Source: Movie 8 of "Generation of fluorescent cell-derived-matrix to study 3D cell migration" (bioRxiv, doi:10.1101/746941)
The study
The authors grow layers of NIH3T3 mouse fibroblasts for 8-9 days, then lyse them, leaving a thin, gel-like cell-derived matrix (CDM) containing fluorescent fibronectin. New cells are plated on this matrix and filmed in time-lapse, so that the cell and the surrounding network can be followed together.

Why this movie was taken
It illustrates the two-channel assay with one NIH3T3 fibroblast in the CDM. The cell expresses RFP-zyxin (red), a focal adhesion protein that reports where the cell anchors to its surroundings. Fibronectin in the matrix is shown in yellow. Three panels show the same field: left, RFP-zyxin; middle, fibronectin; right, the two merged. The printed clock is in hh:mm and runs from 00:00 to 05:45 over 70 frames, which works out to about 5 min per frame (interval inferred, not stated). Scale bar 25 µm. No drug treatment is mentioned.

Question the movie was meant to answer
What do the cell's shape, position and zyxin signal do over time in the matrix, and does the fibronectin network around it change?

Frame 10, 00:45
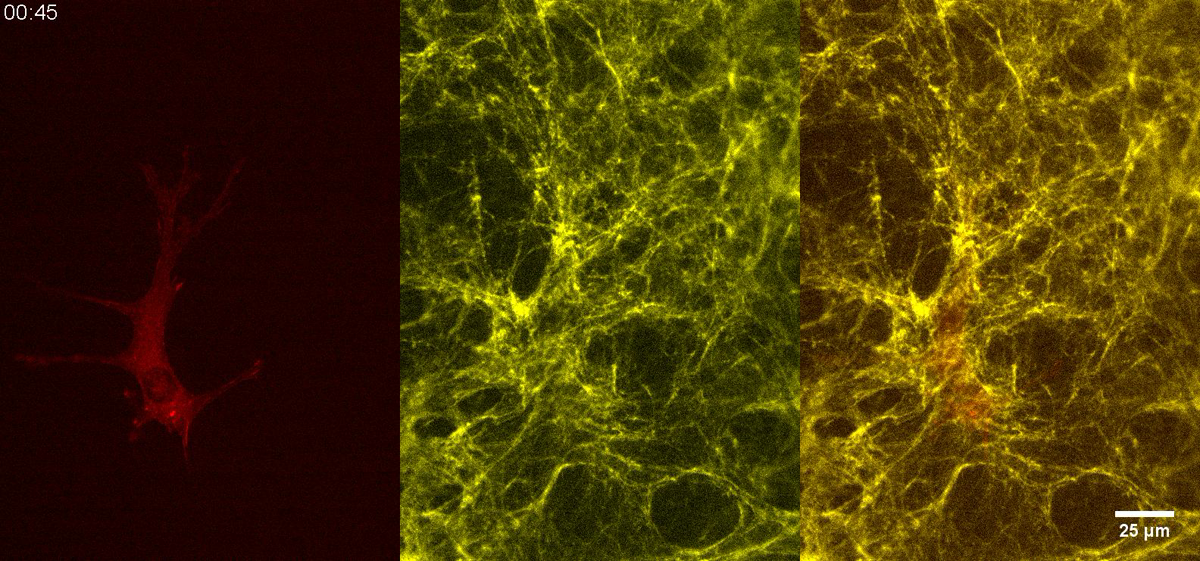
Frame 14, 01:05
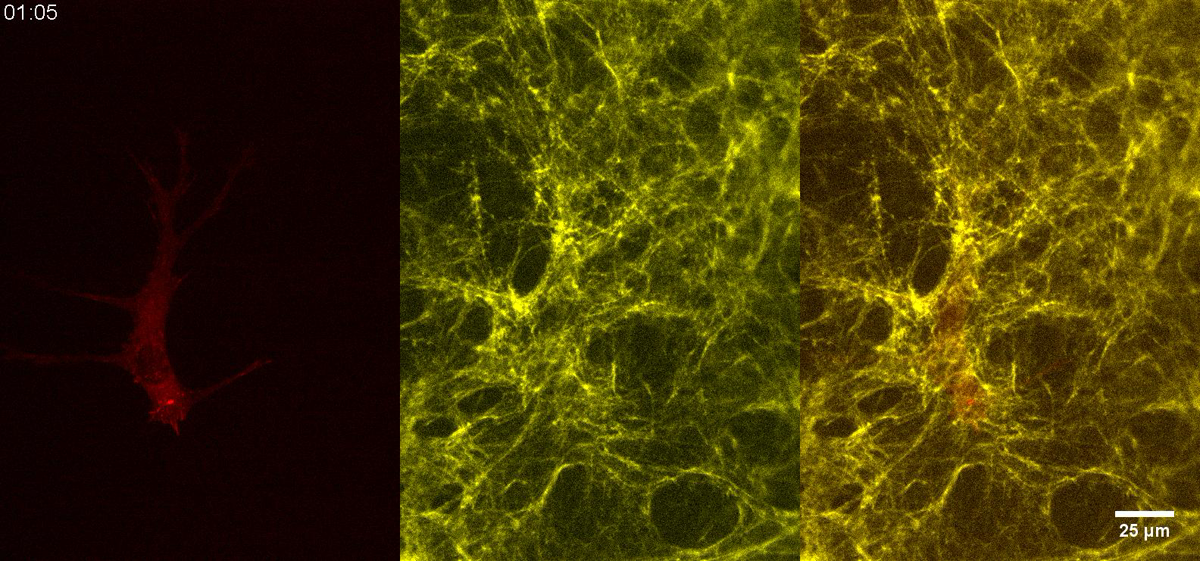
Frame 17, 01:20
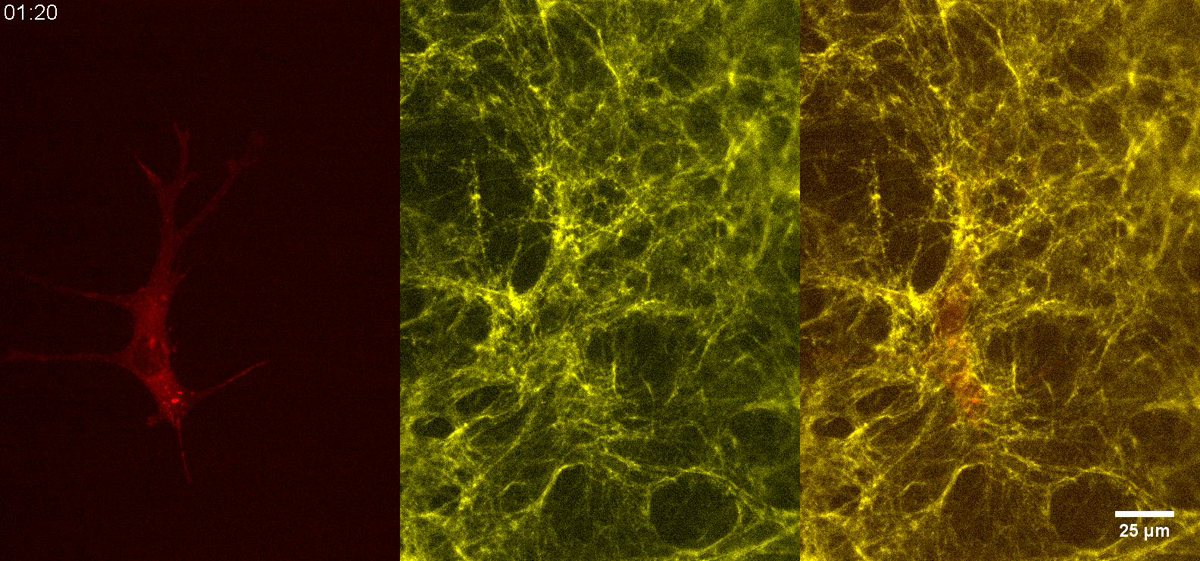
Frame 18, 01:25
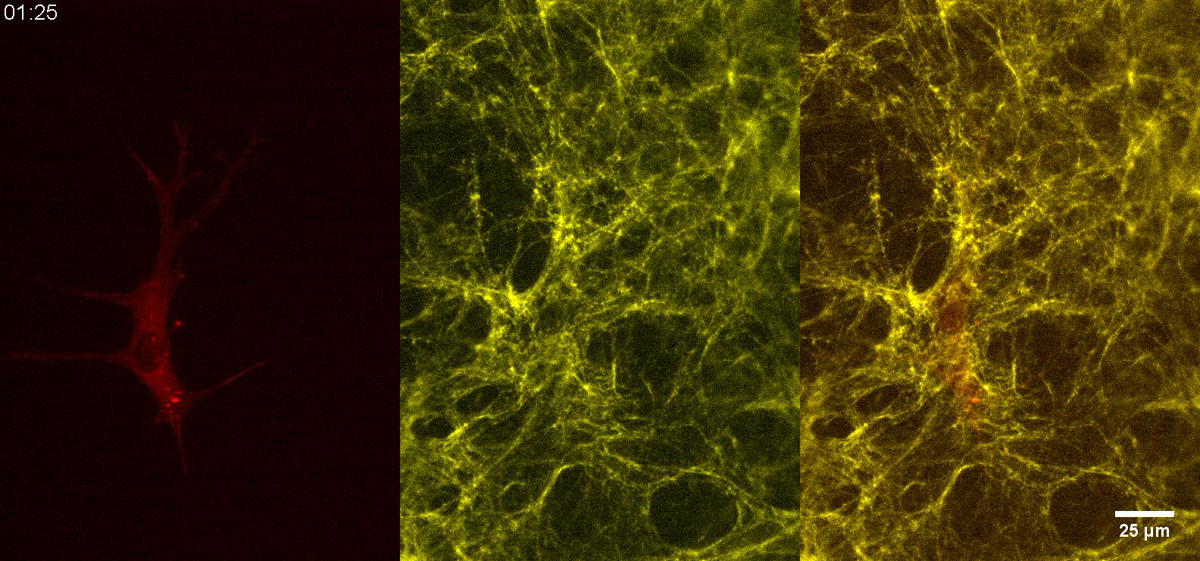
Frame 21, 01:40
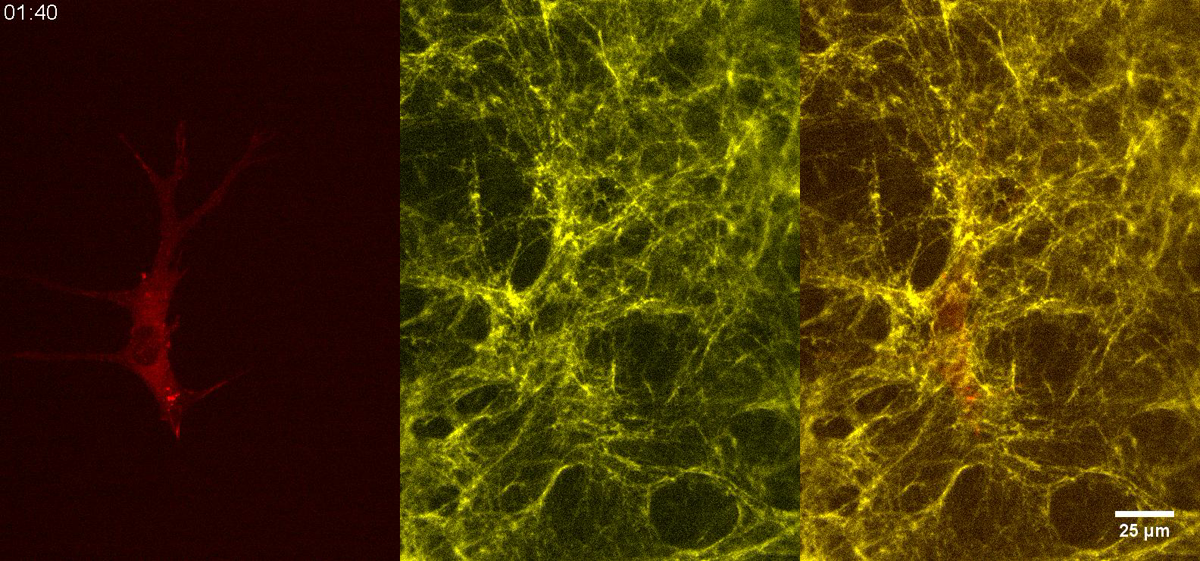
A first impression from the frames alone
Matrix beside the front arm is carried forward rather than drawn back. In common models, front adhesions pull substrate rearward and rear adhesions pull it forward. Here fibronectin beside the arm moves forward by about 10-13 µm in total. Fork fibres draw back by about 1 µm by 00:45 but move forward by 02:20. The point toward which matrix is drawn may therefore lie ahead of the nucleus and move forward, or rear and side anchors may dominate local pulling while the branch tips hold the opposing load. This is stronger than saying that the cell deforms its matrix, because it concerns where the contraction centre lies.

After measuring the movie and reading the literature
Matrix beside the front arm moves forward
As this one fibroblast crawls, the fibres beside its long front arm move forward by up to about 10 µm while fibres farther ahead move back, so the matrix gathers ahead of the nucleus, as expected if the contraction is centred nearer the middle of the cell than on its rear-placed nucleus.

What could not be tested comes first. There is no relaxed matrix, cell-free control, myosin inhibition, force or 3D measurement, so the cause of the motion and which anchors carry load are inference. Prediction of the second half of the film also did not favour a moving contraction over a fixed one.

What is seen: in this one cell, fibronectin beside the front arm moves in the direction of travel, 10-11 µm at the peak and 4-8 µm over the rest of the arm and body zone. Fork fibres draw back about 1 µm by 00:45 and then go forward by 02:20. Matrix at the branch tips comes back 3-6 µm and matrix behind the tail recoils 1-3 µm. Drift, tracking error and bleed-through do not explain it; 26 of 26 patches practically never under the cell moved forward.

The reader's interpretation is half right. Matrix converges ahead of the nucleus in 4 of the 5 windows where the convergence is in the field; in 1 it is about 6 µm behind, and in 3 further windows it is out of the field. It does not march forward steadily. Nor does it upset the ordinary rule that fronts pull back and rears pull forward, because the nucleus lies about 30 µm behind the cell's middle. A contraction centred on the midpoint explains 85% of the displacement, on the nucleus 47%. The arm base is thus in the half expected to move forward. A fixed contraction ahead does slightly better (87-88%) but misses the rear recoil. Displacement since frame 1 records change in contraction, so its convergence need not mark the contraction centre (inference).

Movie 2, another NIH3T3 cell, repeats the forward carry in both legs measured, by about 2 µm, making 2 of 2 cells. Rearward motion ahead appears in only one of the two legs. Other cell types could not be measured, so the claim covers NIH3T3 only.

The source paper mentions localised contraction centres with a front-back phase shift; Figs 4-7 do not report this carry. The authors' 2022 paper has contraction regions ahead of and behind the nucleus that travel with the cell. Neurons have a contraction centre in the proximal leading process, and cancer cells pull collagen from in front of the nucleus. What is left as new is the hours-long net shift in one cell: a measured new case of a known kind.

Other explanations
1) Contraction building at a fixed site ahead of the nucleus, the cell being drawn to it. For: whole-film convergence y=120 in both halves, marginally best fit and prediction. Against: rear recoil. 0.35 as the main explanation. 2) Alternating front contraction and rear release, the authors' view. For: windows do alternate (front drawn back 00:00-00:45 and 03:45-04:30, forward pulses 00:45-02:15 and 04:30-05:15). Not tested as a cycle: their roughly 8-min period is too fast for 5-min frames. Compatible with the others. 3) Rear and side anchors dominate and branch tips hold the load: untested, no forces; 0.2 as a contribution. 4) Cell body pushing matrix ahead like a piston: against, matrix to the side and behind the nucleus also moves forward and matrix far ahead comes back in Movie 8; the later leg of Movie 2, with no rearward motion ahead, does not exclude it there; 0.1. 5) Drift, bleed-through or tracking error as main cause: tested, rejected, <0.03.

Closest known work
Nearest: PMC9395190 (opened, parts read), the authors' 2022 eLife paper: same assay and RFP-zyxin; contraction-extension regions in front of and behind the nucleus, moving with migrating cells (13 motile cells). Same: a contraction region ahead of the nucleus. Left as new: only the hours-long net displacement, about 10 µm forward beside the arm, in 1 cell (2-5 µm over shorter times in a second); not seen in the parts I read. PMC7490296 (opened by passages; review citing Jiang 2015 and Umeshima 2019, which I did not open): myosin II-dependent contraction centre in the proximal leading process of neurons. PMC9098560 (opened by passages): bladder cancer cells in collagen, actin in front of the nucleus pulling, fibres relaxing at the rear. PMC7480866 (not opened, search result): push-pull model, a lead only.

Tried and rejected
Drift, bleed-through and tracker error as main cause. A single contraction centred on the nucleus (R2 0.42-0.52). Steady forward march of the convergence point: it jumps, is out of field in 3 of 8 windows, is behind the nucleus in 1 of 5, and is at y=120 in both halves. Separating moving from fixed contraction by fit: not achieved. Phase-contrast tracking of Movie 6 failed.

